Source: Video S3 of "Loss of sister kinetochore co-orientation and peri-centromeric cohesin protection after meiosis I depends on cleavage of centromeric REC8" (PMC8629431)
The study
The authors use microsurgery to move spindle-chromosome complexes (SCCs, the spindle with its chromosomes) between mouse oocytes at different meiotic stages, and ask what determines how chromosomes attach and separate in each division.

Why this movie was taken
An SCC from a metaphase I oocyte, carrying bivalents (joined homologous chromosomes, four chromatids), was fused into a metaphase II oocyte, whose own chromosomes are dyads (two joined sister chromatids). The oocytes are wild type and were artificially activated with strontium to start the second division; the methods say cytochalasin B was used to block cytokinesis. Magenta is H2B-mCherry (chromosomes); green is eGFP-CENPC (kinetochores). Left panel, 'Fused': the transferred SCC joined the host spindle. Right panel, 'Separated': it stayed apart. Dashed outlines in the first frame mark bivalents and dyads. Confocal imaging; the methods give 26 sections 2 µm apart, every 15 min. No clock or scale bar is seen in the frames supplied.

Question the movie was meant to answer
How do transferred bivalents and host dyads behave after activation in the same cytoplasm, and does sharing a spindle matter?

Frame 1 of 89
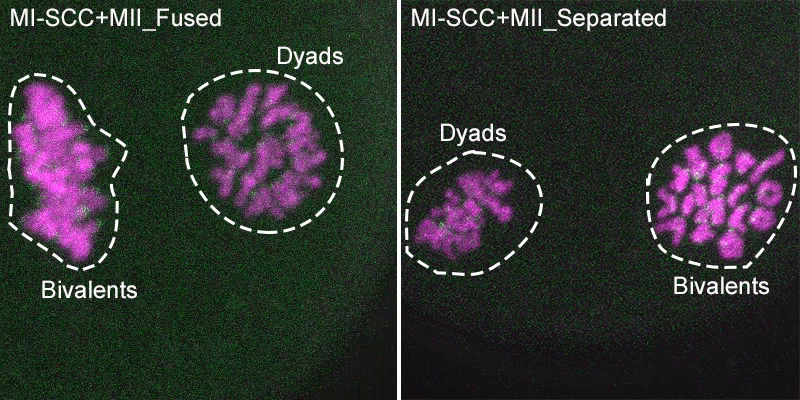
Each oocyte holds two chromosome sets in one metaphase II cytoplasm, and both sets are still condensed and undivided. H2B-mCherry shows the host dyads as slender chromosomes, arranged in a rosette in the "Fused" oocyte, probably a metaphase plate viewed along the spindle axis. The bivalents are bulkier, as expected with four chromatids each, and some in the "Separated" oocyte form closed rings, typical of homologues joined by crossovers on both sides of the centromere. Even in the "Fused" oocyte the sets lie well apart, so the spindles, which are unlabelled, have probably not yet merged. eGFP-CENPC is too faint here to pair kinetochores reliably.

From other work, in meiosis I sister kinetochores face the same pole, and separase cuts arm cohesin to part the homologues while SGO2-PP2A protects centromeric cohesin. In meiosis II sisters face opposite poles and the remaining cohesin is cut. Metaphase II arrest holds because EMI2 restrains APC/C; strontium triggers calcium rises that lift this block, freeing separase and lowering CDK1 activity.

The transfer asks whether bivalents keep a meiosis I pattern or adopt a meiosis II one in this cytoplasm, and whether sharing the host's spindle changes the outcome. With cytokinesis blocked, the products should stay inside the oocyte.

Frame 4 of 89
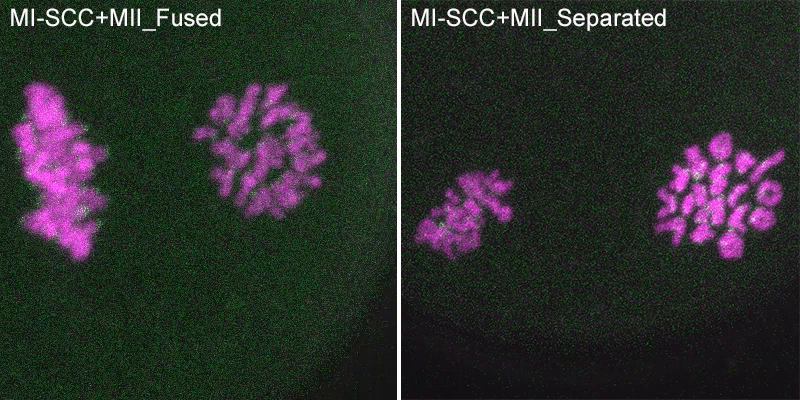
Neither chromosome set has visibly changed. The host dyads and the transferred bivalents keep exactly the same arrangement in both oocytes, down to the ring-shaped bivalents and the tilt of single chromosomes, and no homologues or sister chromatids have parted.

This should not be read as evidence of a stable metaphase arrest. Living chromosomes on a spindle normally shift a little between time points 15 min apart, and such a complete match suggests that the opening time point is simply being held on screen while the outlines are shown. The frames therefore tell us nothing yet about whether strontium has released APC/C, or whether the bivalents and dyads will respond at the same time. The separation of the two sets in the "Fused" oocyte is likewise still the starting condition, so it does not show that their spindles are slow to merge.

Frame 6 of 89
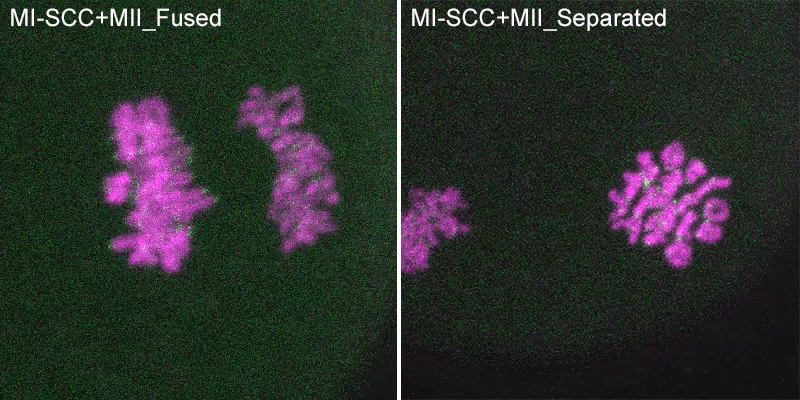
In the "Fused" oocyte, the two spindles are probably beginning to join. The bivalents have closed about a third of the gap to the dyads, and the dyad rosette has turned into an edge-on plate, roughly parallel to theirs. This brings the two spindle axes closer to alignment, as expected if microtubules from neighbouring poles meet and are crosslinked and drawn together by motors such as dynein, HSET or kinesin-5. The spindles are unlabelled, so that mechanism is a guess, and the two plates remain distinct.

One compact chromosome now lies off the bivalent plate, on the side away from the dyads. It is probably an intact bivalent that has lost alignment, since no matching partner is seen moving the opposite way.

In the "Separated" oocyte both sets shift together, mostly whole-cell drift, and ring bivalents persist. Neither oocyte shows anaphase, so there is no sign yet that separase has cut cohesin.

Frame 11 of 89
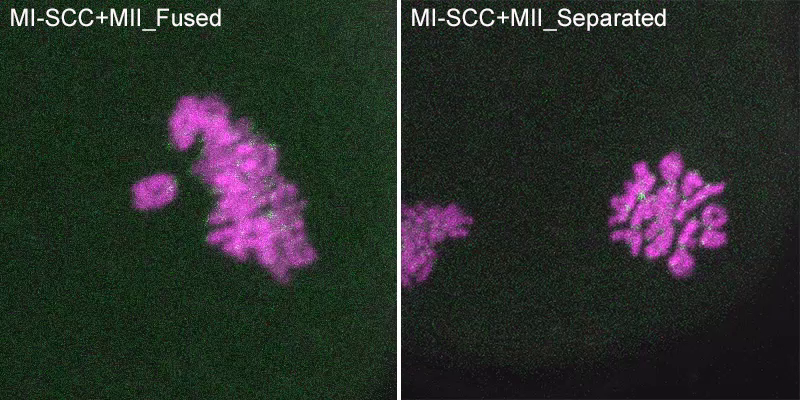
In the "Fused" oocyte, the two chromosome sets have come together on what is now probably one shared spindle. Bivalents and dyads have closed the remaining gap and met roughly midway, forming a single oblique plate, so the two spindles have probably aligned their axes and merged their poles. Several chromosomes lie side by side across the plate, consistent with kinetochores pulled toward opposite poles. The dyads may be the fainter chromosomes along the far edge, but the sets can no longer be cleanly separated.

The stray chromosome now shows a pale centre, like a ring bivalent, which supports its being intact and unaligned. The plate moved farther toward the dyads than it did, so it was left behind; a eGFP-CENPC signal on its plate-facing end hints at a kinetochore there, though not at its attachment.

In the "Separated" oocyte the sets remain apart and ring bivalents persist. Merging has therefore preceded any visible anaphase, and cohesin still holds both chromosome types together.

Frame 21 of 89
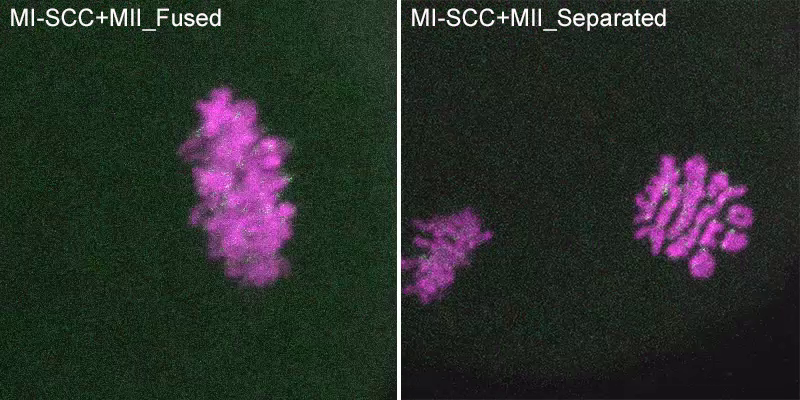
In the "Fused" oocyte, the shared plate is consolidating before anaphase. The stray, probably ring-shaped bivalent is no longer outside the plate, so it has most likely congressed: its kinetochores gained microtubule attachments, and motors and microtubule dynamics brought it to the equator. Its disappearance within one time point fits active transport, though its entry was not captured. The plate has also turned more upright, and the slender chromosomes that briefly projected toward one pole have largely drawn back, which looks like alignment rather than segregation. Some eGFP-CENPC spots lie on the plate's edges, consistent with kinetochores pulled poleward while cohesin resists, but sister orientation cannot be resolved.

In the "Separated" oocyte, the bivalents look more elongated and parallel, perhaps through tension or a tilt of their spindle, and a ring persists. The dyads stay apart as an undivided cluster.

Each arrangement is held for about five frames, so only about two time points (perhaps 30 min) have passed. Neither set has visibly lost cohesion.

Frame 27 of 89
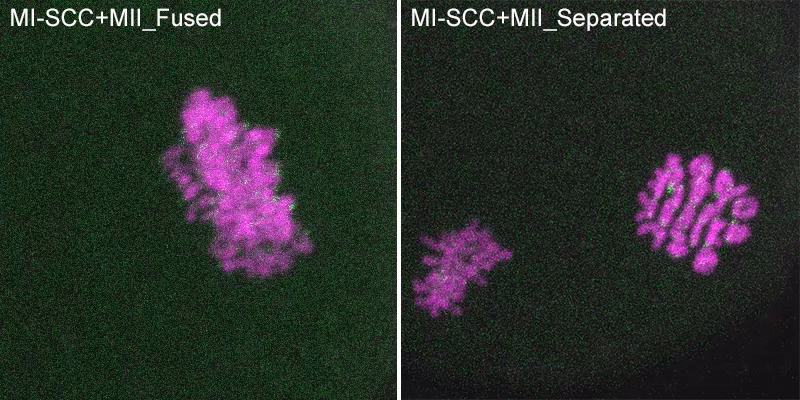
The shared plate in the "Fused" oocyte is still being remodelled, and cohesin still appears to hold. The whole plate has tilted back to an oblique angle, so its spindle has probably rotated. Slender, fainter chromosomes again project from one face, with more loosely packed ones at one end. No matching set moves the opposite way, so these are more likely chromosomes turned into view or oscillating than separating sisters. They may be dyads, but brightness also depends on depth. Their return weakens my earlier reading that the plate was steadily consolidating. Clearer eGFP-CENPC spots line the opposite face, as expected for kinetochores under poleward pull, though their partners are not resolved.

In the "Separated" oocyte, the bivalents remain parallel, intact bars with a persistent ring. Some look thicker, and a few eGFP-CENPC spots are brighter, perhaps from a change of focus. The dyads have moved slightly relative to the bivalents but stay apart and undivided. With only one new time point, neither spindle arrangement has visibly triggered anaphase first.

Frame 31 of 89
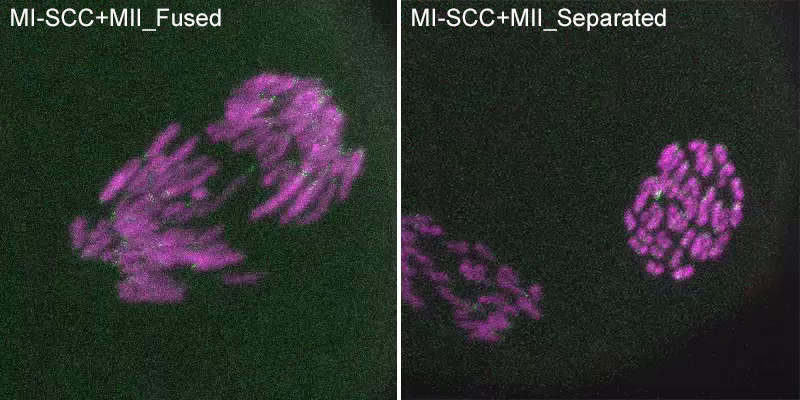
The shared spindle in the "Fused" oocyte has entered anaphase, so strontium has probably released APC/C and let separase cut cohesin. Within about one time point, the single plate has split into two large groups with nearly equal H2B-mCherry, moving apart across its former plane, which supports the earlier inference of one shared bipolar spindle. Rod-like arms trail toward the midzone, and several rods carry eGFP-CENPC near their poleward ends, as expected when kinetochores lead. A few thin chromosomes lag between or beside the groups, perhaps from incomplete cohesin loss or merotelic attachment. Bivalent and dyad products are intermixed, so whether homologues or sisters parted cannot be told here.

In the "Separated" oocyte, the bivalents have also come apart. Their bars have given way to roughly one and a half to two times as many shorter bodies, each with about half a bar's H2B-mCherry, and the field has lengthened by about a fifth along the direction in which the bars lay. Spindle rotation alone would not explain this; the spindle is probably steeply tilted, so the two outgoing groups still overlap. Halves rather than quarters, many of them paired-looking, favour homologues parting with sisters still joined, although crowding limits the count. The dyads have dispersed into small bodies with a sparse region between two looser groups, which suggests sister separation viewed obliquely. Both sets therefore changed at about the same time, as expected if they respond to the same cytoplasmic signal.

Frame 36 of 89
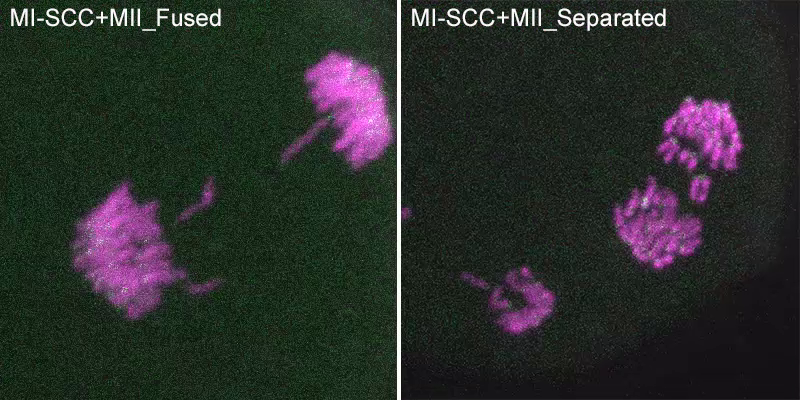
Both oocytes are now in late anaphase. In the "Fused" oocyte, the shared spindle has probably elongated, because its two groups are about 1.7 times as far apart after one time point, and their trailing arms have been drawn into compact masses. At least three thin chromosomes lag, each with about as much H2B-mCherry as one chromatid. One trails from a mass with an eGFP-CENPC spot at its mass-facing end, so its kinetochore is probably being pulled that way. A bent one lies isolated nearer the other mass, perhaps merotelically attached. Dyad sisters parting late would fit their size, but a bivalent's sister that parted prematurely would too.

In the "Separated" oocyte, the bivalent products now form two distinct groups, moved apart along the direction in which the bivalent bars had lain. This fits homologues that were stretched toward opposite poles. At the trailing edge of one group, two products are still pairs of rods with eGFP-CENPC concentrated at their shared leading end. A third pair of parallel rods lies between the groups, with eGFP-CENPC capping both rods at the end facing that same group. These look like dyads whose sisters stayed joined and face one pole, as in meiosis I, although a small undivided bivalent is possible for the third. The host dyads have left one ring-shaped group with a straggler and about half their earlier H2B-mCherry, so its partner has probably moved out of view. Both sets have thus responded without sharing a spindle.

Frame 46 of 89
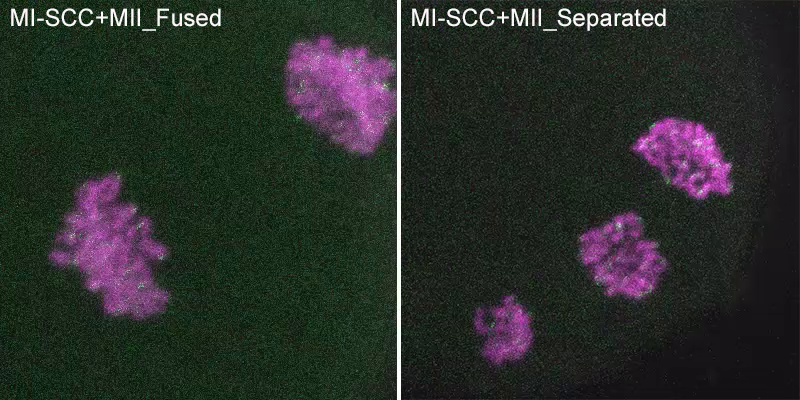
Both oocytes are finishing anaphase, with segregation largely complete and the chromosomes still condensed. In the "Fused" oocyte, the two masses are hardly farther apart than before, so the shared spindle has probably stopped elongating. The thin laggards vanished within one time point, probably drawn into the masses, which suggests late or merotelic attachment rather than permanently linked chromatids, though their destinations were not captured. Both masses have broadened, and the fully visible one now bristles with knobby arms instead of smooth, parallel ones. The poleward pull that aligned those arms is probably easing, although a turn of the mass could contribute.

In the "Separated" oocyte, the bivalent products moved about a fifth farther apart, mostly at first, and then slowed. The paired body between them is gone. The group its eGFP-CENPC end had faced gained about the amount of H2B-mCherry the body carried, while the other group gained none, so it was probably drawn in whole. The dyad straggler has also disappeared, and its group has narrowed from a ring to a C-shaped clump.

No smooth, rounded nuclei have formed, so falling CDK1 activity, if under way, has not yet visibly decondensed the chromatin. The groups are now too crowded to follow the paired products individually.

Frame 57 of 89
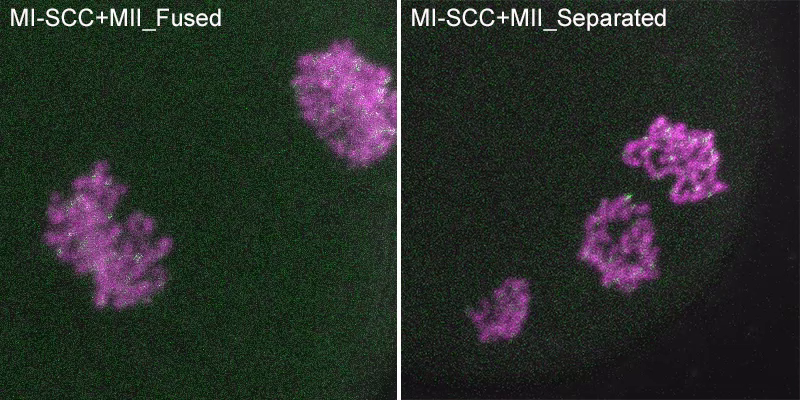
Chromosome segregation has ended in both oocytes, and several of the separated groups are now opening out rather than forming nuclei. In the "Fused" oocyte, the two masses are no farther apart, and the fully visible one has opened a deep notch with knobby arms at its edges. In the "Separated" oocyte, one bivalent-derived group has spread into loops and strands, while its partner has opened into a ring. They lie slightly closer together, so that spindle is no longer pushing them apart. The dyad group has instead flattened into a narrower clump.

The poleward pull has probably relaxed as kinetochore microtubules disassemble. A few eGFP-CENPC spots sit on the sides of the bivalent-derived groups that face each other. The brightest of these already lay toward the partner in late anaphase, so it may mark kinetochores that lagged from the start and is not by itself evidence of relaxation. Early chromatin decondensation might contribute to the opening, but the strands are still distinct, so the chromosomes remain largely condensed. No cleavage is seen, consistent with cytochalasin B.

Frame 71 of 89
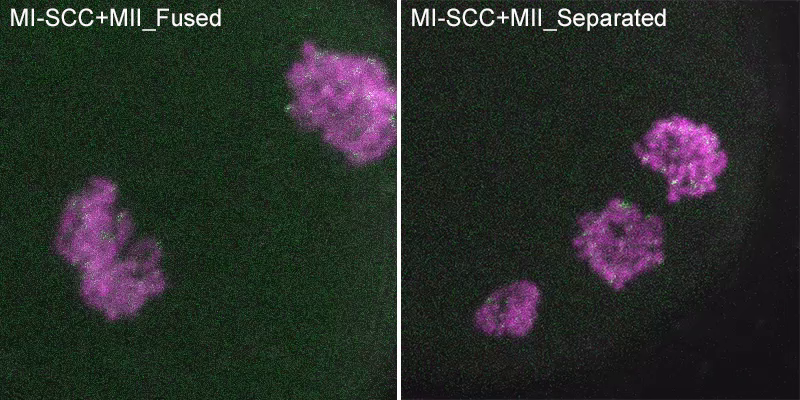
Both oocytes seem to be edging out of M phase: the segregated groups are drawing together again as coherent chromatin masses, with no further poleward movement. In the "Separated" oocyte, one bivalent-derived group pulled its loops into a rounded body within about two time points, and its partner's hollow centre has largely filled in as it broadened slightly. The dyad group opened briefly, then closed into a smoother clump. The loosening I described was therefore temporary there, and not a steady trend.

Strands are harder to follow and edges softer, especially in the "Fused" masses, where one keeps shifting between notched and filled. Falling CDK1 activity probably lets chromosomes cluster and begin decondensing, although focus could contribute. No smooth, round nuclei are visible.

The groups remain separate, with no cleavage between them. A bright eGFP-CENPC spot stays on the partner-facing edge of one bivalent-derived group, making large rotation during this interval less likely. The crowded groups add nothing further about sister pairing.

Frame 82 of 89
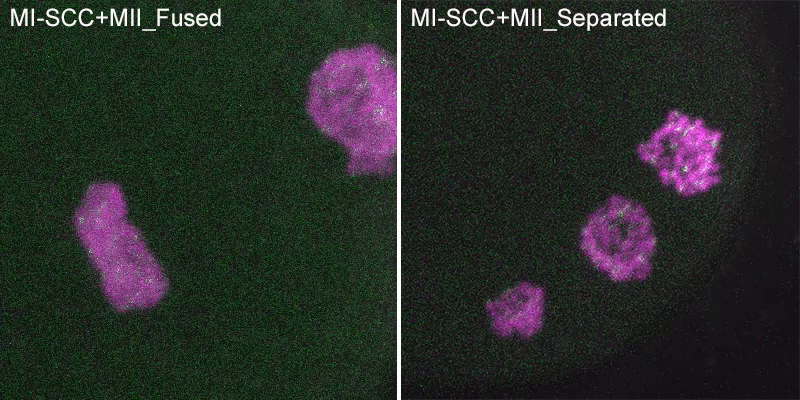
The "Fused" oocyte is now passing through late telophase, with both chromatin masses changing from packed chromosomes into more continuous bodies. After about two time points, knobby arms have been absorbed and outlines are much smoother. The notched mass has filled into a smooth, waisted rod, and its partner has rounded up with one lobe remaining. Falling CDK1 activity probably allows decondensation, while BAF-linked chromatin and a reforming nuclear envelope could unify each surface, although no envelope marker is present. Both outlines changed, so focus alone is unlikely.

The "Separated" oocyte lags behind. One bivalent-derived group is again spiky with distinct strands, its partner is rounder but hollow, and the dyad group is still a knobby clump. My earlier view that both oocytes were progressing similarly was therefore too strong. With one oocyte of each kind, this delay cannot be attributed to keeping the spindles apart. The segregated groups in each oocyte remain separate.

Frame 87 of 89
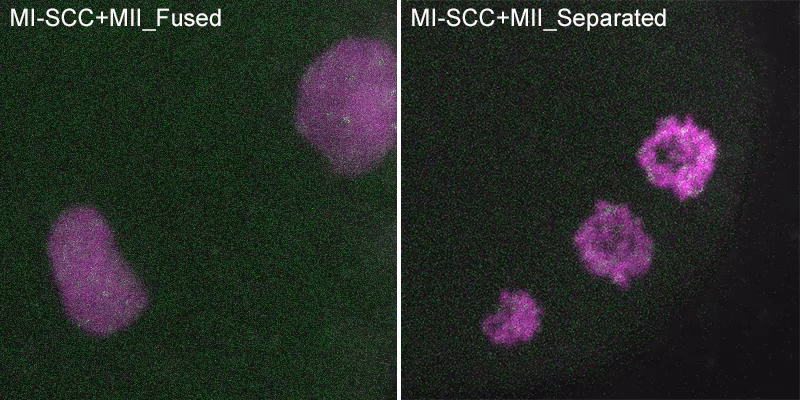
The "Fused" oocyte is now turning its two chromatin masses into nuclei. Within about one time point, both have swollen: the waisted rod has widened by roughly a third and its partner has absorbed its remaining lobe. H2B-mCherry has become dimmer and more even, as expected when the same chromatin spreads through a larger volume. Defocus could soften the edges, but is less likely to explain growth and smoothing in both masses. Low CDK1 activity has probably allowed a nuclear envelope to close and protein import to inflate it, though no envelope marker shows this. Only a few eGFP-CENPC spots stand out, perhaps because centromeres are clustering or kinetochores are disassembling. Since the bivalent and dyad products intermixed during anaphase, each nucleus probably encloses both.

The "Separated" oocyte still has three knobby groups. One bivalent-derived group has retracted its spikes into a thick ring, but none has swollen or dimmed, so its lag persists.

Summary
Strontium probably lifted EMI2 inhibition of APC/C, freeing separase to cut cohesin. Neither calcium nor spindles were labelled. Each arrangement lasts five frames, so my times assume 15 min per five frames. Bivalents and dyads began apart and undivided. In the "Fused" oocyte they met on one apparent plate by about 30 min (frame 11), and a stray, probably intact bivalent then joined it. In the "Separated" oocyte the sets stayed apart. By about 90 min (frame 31) the shared plate was in anaphase, and both separate sets were dividing too: the bivalents had given way to more numerous bodies with about half the H2B-mCherry each. Two bivalent-derived groups were evident by about 105 min (frame 36). Segregation had ended by about 165 min (frame 57). Several groups then opened out and regathered without visible cleavage, as cytochalasin B predicts. At about 255 min (frame 87), both "Fused" masses had swollen and smoothed into probable nuclei, whereas the three visible "Separated" groups remained knobby and condensed.

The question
The movie answers much of this. Both chromosome types respond to activation in the same cytoplasm at roughly the same time, and bivalents divide without the host's spindle (frames 31–57). A shared spindle also carries both types through one anaphase (frame 31). In the "Separated" oocyte, the bivalents probably parted homologues and kept sisters together, as in meiosis I. They broke into halves rather than quarters, and at frame 36 at least two products were still paired rods with eGFP-CENPC at one shared leading end. Metaphase II cytoplasm therefore did not visibly impose a meiosis II pattern on them, which suggests that the pattern travels with the chromosomes. Other work fits: oocytes that never had separase activity in meiosis I segregate into dyads, not chromatids, after strontium, because their sister kinetochores were not individualised (PMC12436617). Crowding prevents scoring every chromosome, and in the "Fused" oocyte the mixed products hide the pattern, so whether sharing a spindle changes it is not settled. Visibly, sharing mixes the products into two masses instead of keeping the sets apart.

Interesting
1. The "Separated" oocyte formed no visible nuclei while the "Fused" one did. Unmerged spindles might delay M-phase exit, or activation may simply have been weaker; confidence in a spindle effect is low. Follow CDK1 activity and a nuclear-envelope marker in many oocytes of each kind.

2. The shared spindle moved its masses about two and a half times as far apart as the separate bivalent products moved on screen (frame 57), but only about one and a half times when scaled to each metaphase plate. The bivalent spindle was probably tilted, and the host dyads' other group left the view, so those groups may also have moved far apart. Confidence that merging itself adds elongation is low. Measure pole distances in 3D with labelled tubulin.

3. Thin chromosomes lagged in the "Fused" anaphase, then vanished from view by frame 41. Their H2B-mCherry content is about that of single chromatids, so they may be late dyad sisters or sisters that left a bivalent too early, perhaps merotelically attached. I am fairly sure they lagged, but unsure of cause or origin. Label the donor and host chromosomes differently, image faster, and examine cold-stable attachments.

